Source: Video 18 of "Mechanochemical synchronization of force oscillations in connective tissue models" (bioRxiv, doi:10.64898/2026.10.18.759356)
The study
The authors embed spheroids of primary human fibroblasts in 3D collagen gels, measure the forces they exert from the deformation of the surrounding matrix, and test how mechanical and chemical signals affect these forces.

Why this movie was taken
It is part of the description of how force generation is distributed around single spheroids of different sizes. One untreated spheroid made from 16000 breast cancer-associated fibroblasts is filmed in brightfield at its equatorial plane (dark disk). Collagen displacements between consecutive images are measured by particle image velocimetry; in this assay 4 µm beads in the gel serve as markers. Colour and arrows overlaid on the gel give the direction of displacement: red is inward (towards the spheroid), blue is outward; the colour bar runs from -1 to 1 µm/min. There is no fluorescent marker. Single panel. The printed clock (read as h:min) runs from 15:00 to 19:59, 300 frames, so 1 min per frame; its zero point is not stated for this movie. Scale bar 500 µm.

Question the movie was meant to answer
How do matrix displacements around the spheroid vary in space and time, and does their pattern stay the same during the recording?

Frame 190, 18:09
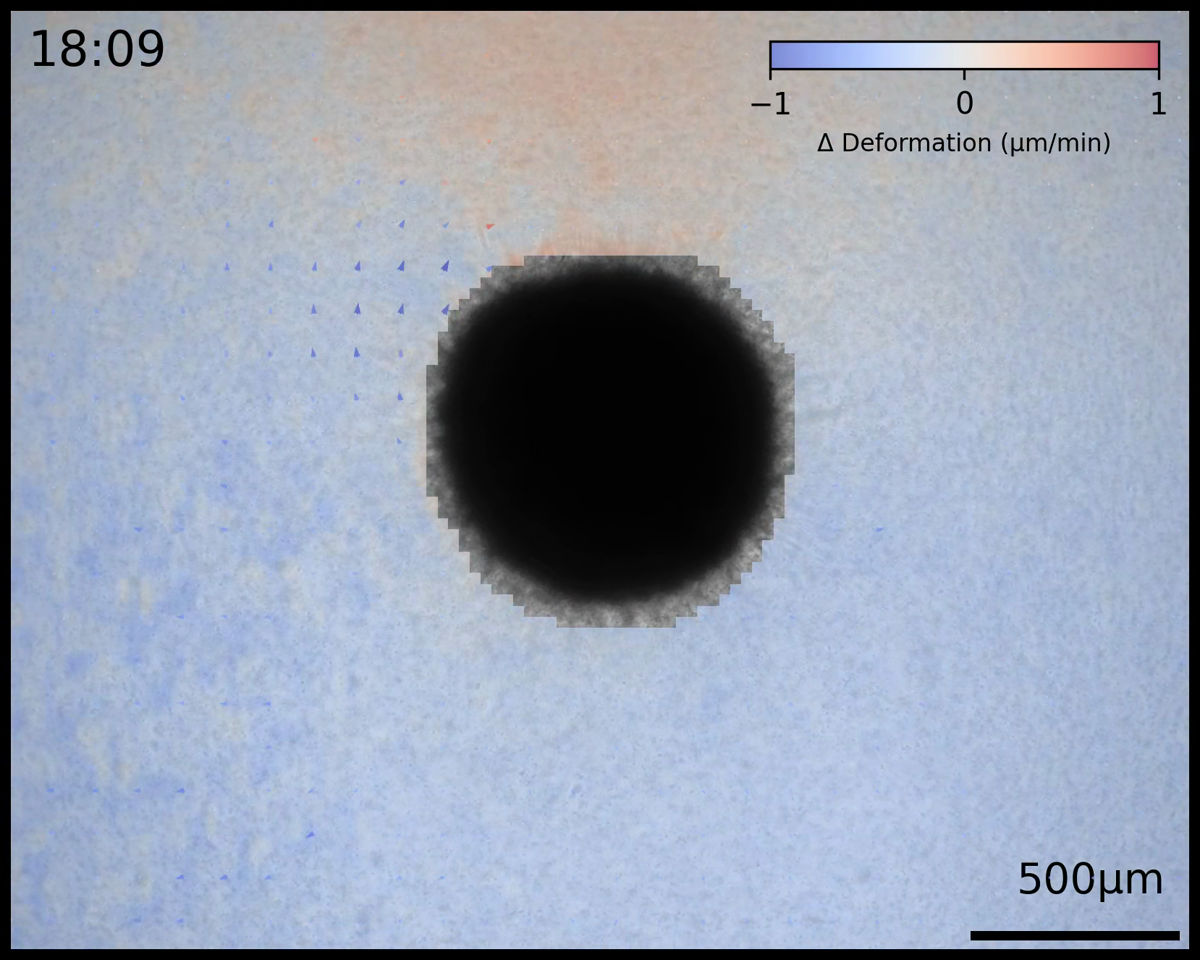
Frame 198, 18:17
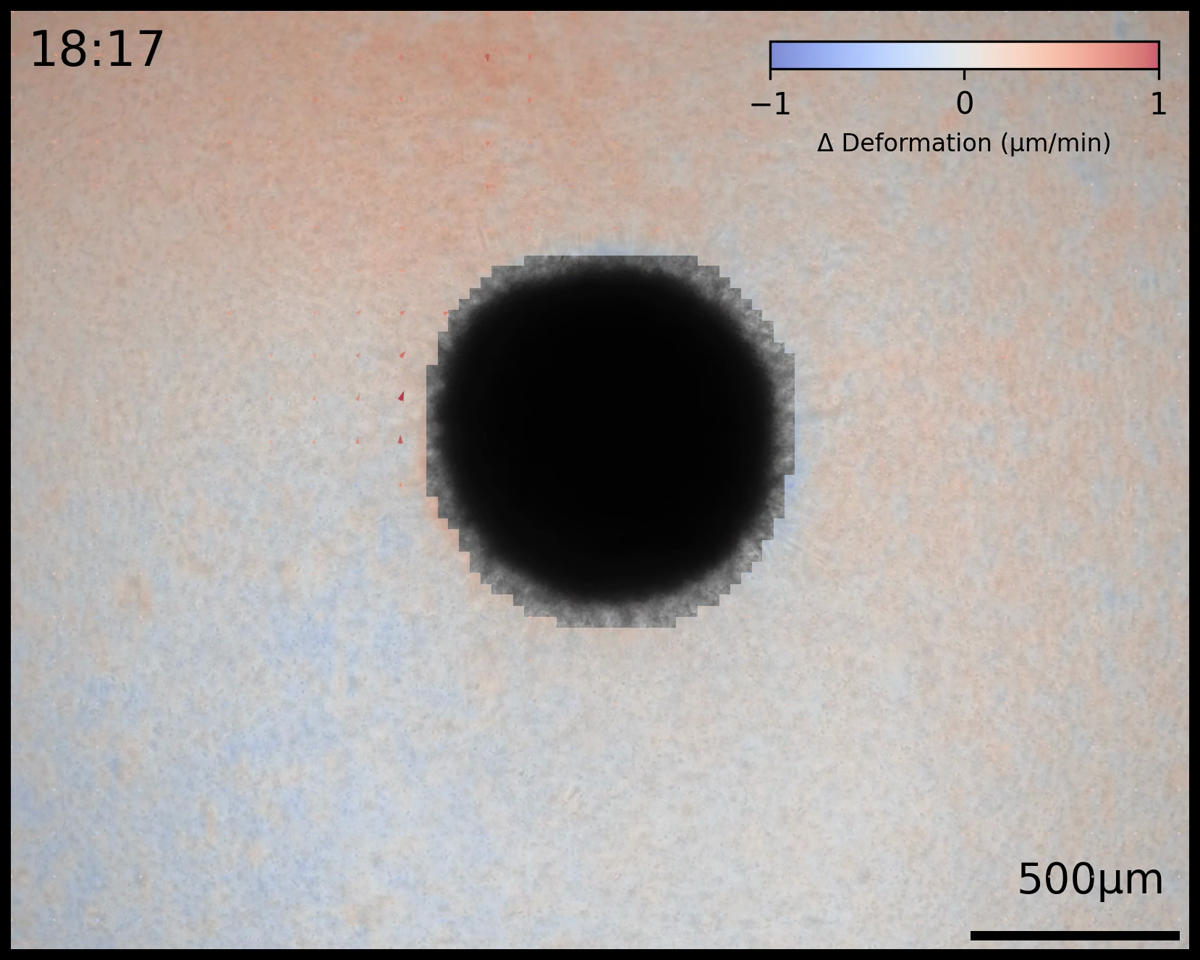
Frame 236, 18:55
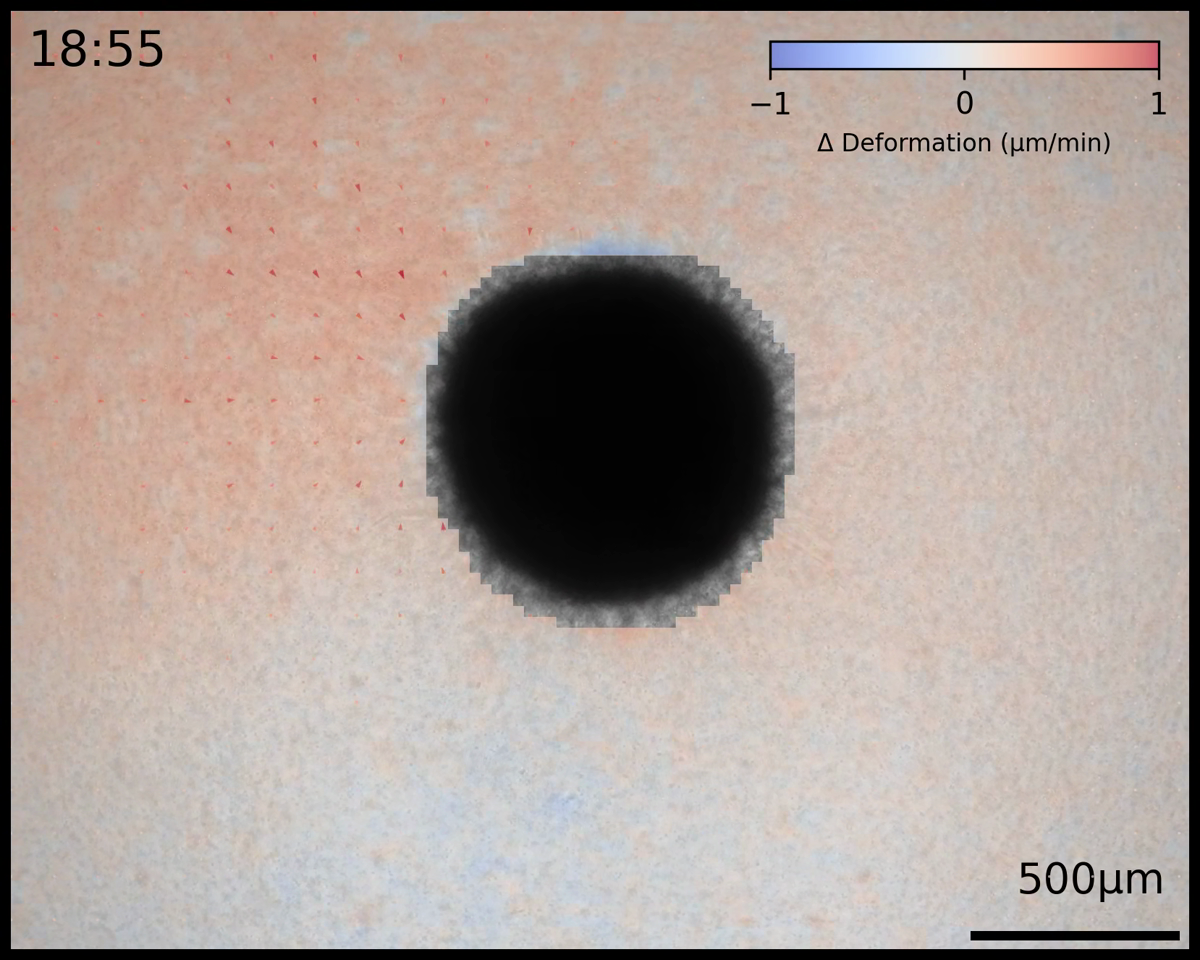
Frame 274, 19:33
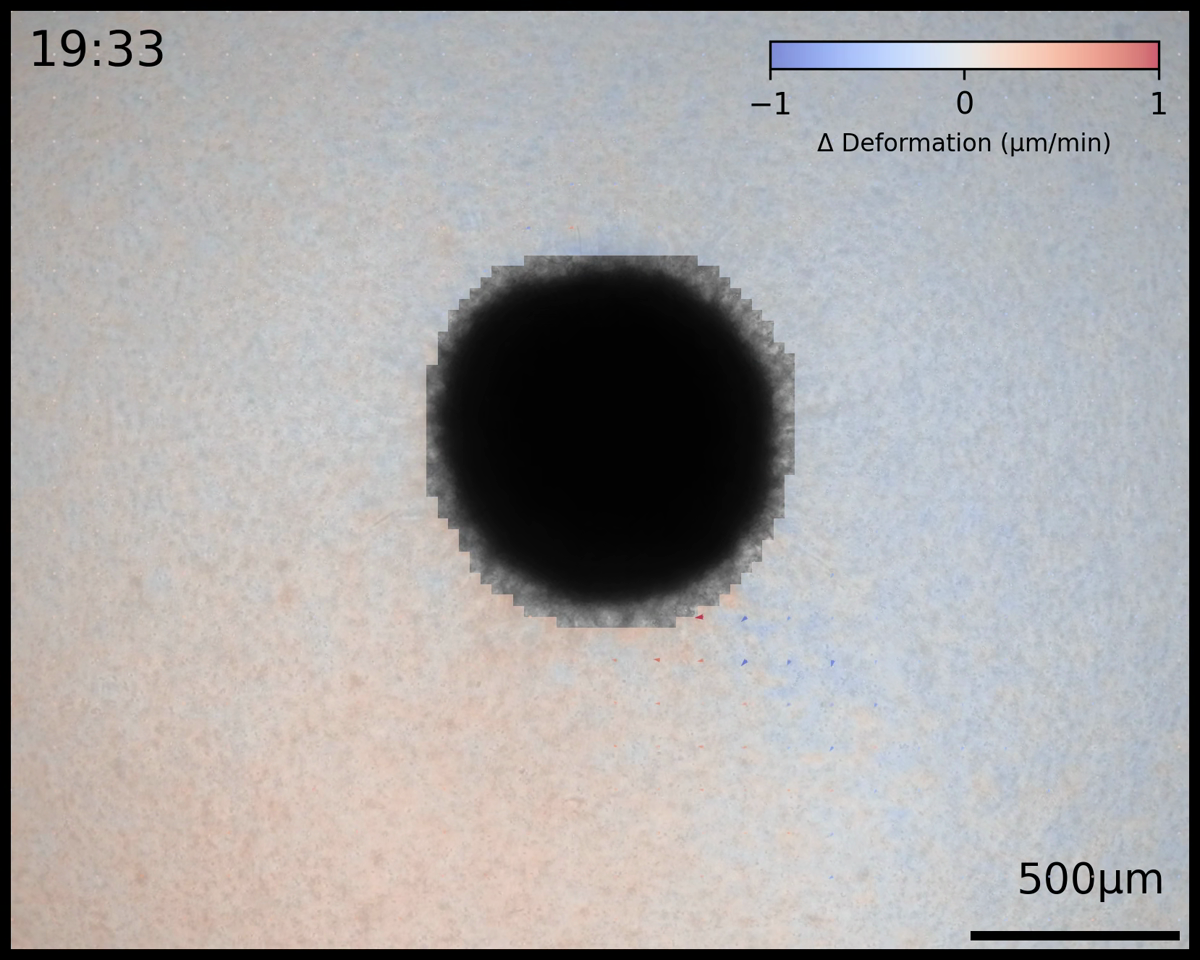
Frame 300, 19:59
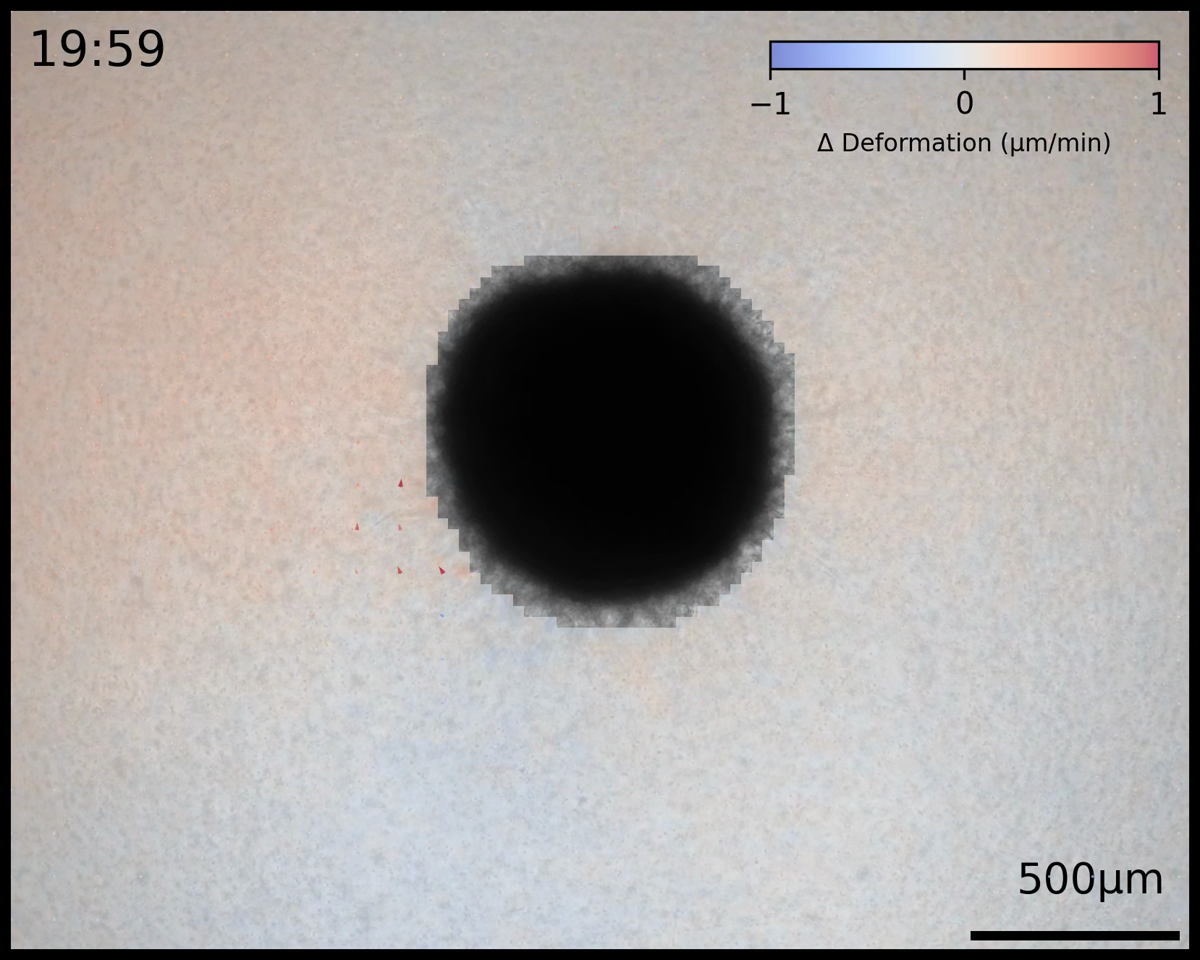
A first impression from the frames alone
Self-sustained contraction wave circulating around a fibroblast spheroid every 8 minutes. Seen: a sector of inward motion followed by an outward sector circles clockwise as imaged for nearly 2 h, each circuit lasting about 8 min, with no return of whole-field recoil. The wave passes at about 0.3 mm/min along a perimeter of about 2.5 mm. Inference: groups of fibroblasts contract, release and re-excite in sequence. On a sphere, a rotating band at the equator implies pivots (spiral cores) nearer the two unseen poles above and below the plane, or a wave restricted to a shell. Rotating activity of this kind is familiar in cardiac tissue; the background mentions none for fibroblast spheroids.

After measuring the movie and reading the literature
One contraction wave keeps circling a fibroblast ball
After about 18 hours in gel, a ball of human fibroblasts stops pulsing all at once, and a single pulling wave instead runs round its edge in one direction every 8 minutes; one larger ball of the four sizes checked does the same in the opposite direction for about 10 hours.

What is untested comes first: no movie here blocks, cuts or images the signal behind the circulating wave, so re-entry is an inference. The motion itself is real, and the authors already report the switch.

For three hours the gel is drawn in and released all round the spheroid about every 20 min. After the last recoil (about frame 178) this stops, and from about frame 196 one inward-pulling sector, trailed by a weaker outward one, runs clockwise to the end: 13.3 turns in 104 min, 7.8-7.9 min each, averaging about 310 um/min. Time-shuffled data never reach this power.

Rigid movement cannot be the whole signal. The two-lobed part of the pattern, which translation cannot make, rotates in lock at half the period. Displacements recomputed from the gel texture follow the coloured recoils and still rotate after common motion is removed. Rocking probably adds to it, since amplitude does not fall with distance. The wave is also uneven: it takes about 3 min over one half of the edge and 5 over the other, with a weak, irregular sector.

Of four spheroid sizes tested in raw brightfield, two rotate: 16000 cells (probably this same spheroid) and 32000 cells, which turns counterclockwise from about 9-9.5 h to 20 h at 9.4-11 min per turn. The 4000-cell spheroid does not, and the 64000-cell one shows no sustained direction. That makes one independent repeat. Opposite handedness argues against a shared instrument bias.

The Video 18 legend states that after about 18 h pulses give way to a wave travelling around the periphery. The text links such activity to pauses, and ED Fig. 18 plots it to 24 h with one slant. In what I read, no period, handedness or speed is given for this state, and it is not called rotation or re-entry. Published speeds concern synchronous pulses and are higher at this size (about 1300-1450 um/min).

Re-entry is the best reading: one arm, no pause, faster than the pulses it replaces and slower in travel, as in heart-muscle rings. The missing rotation at 64000 cells and the uneven speed count against a simple version. A locked phase wave of local oscillators or a one-way pacemaker remain possible. The first reader's pivots near the poles cannot be seen in one plane. Blocking the circuit locally while imaging calcium at several heights would decide: re-entry should stop, a phase wave should continue.

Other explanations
1. Phase wave: locally autonomous oscillators locked with one full turn of phase, no conduction (about 22%). For: very regular period. Against: abrupt 20-to-8 min jump, longer period in the larger spheroid (n=2). Not excluded.
2. A fixed pacemaker with one-way conduction (about 12%). For: amplitude and speed vary with angle, with a weak, slow sector. Against: no start point or pause in the colour map.
3. Rigid translation, stage motion or PIV artefact as the whole signal (about 2%). For: m=1 dominates and does not fall with radius; strong jitter in the raw texture. Against: m=2 rotates in lock; rotation survives translation removal; opposite direction in another spheroid; absent at 4000 cells.
4. Bodily rotation of the cells (about 2%): needs about 300 um/min, far above cell migration (established knowledge).

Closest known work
Nearest: the source preprint (PMC13738475, opened by DOI): same movie and the transition itself. Left as new: period, one-arm continuous circulation, handedness in two spheroids, the 32000-cell case, the re-entry reading.
PMC7070090 (opened): spontaneous re-entrant waves in rings of human stem-cell heart muscle, faster repeating and slower travelling than ordinary beats; differs in electrical excitation, 2-4 Hz, imposed ring.
PMC10039078 (opened): single-wavelength velocity wave around rotating spheroids; differs in being migration at the speed of the body rotation, not contraction.
PMC4057197 (search result only): contraction patterns modelled in Physarum droplets.
PMC11458798 (search result only): calcium waves in embryonic gut mesenchyme.
PMC7192581 (search result only): the force method.

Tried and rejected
Rigid translation (removed in two movies; m=2 test). Noise (time-shift nulls). Colour-only artefact (texture displacement; raw Video 14). Fixed handedness bias (32000 turns the other way). A 64000-cell rotation suggested by eye in checks: not sustained. Size-independent speed, held in the first draft: dropped, n=2 and the 32000 radius reads 449 um in Video 14 against about 490 in Fig. 7b. Uniform speed around the edge: not supported. Second angular mode in low-resolution Video 14: noise level. The single 18-19.5 h direction index for 16000 in Video 14 (0.58) is weak alone, since other panels reach 0.54 by chance; the shuffle test on net power supports it.

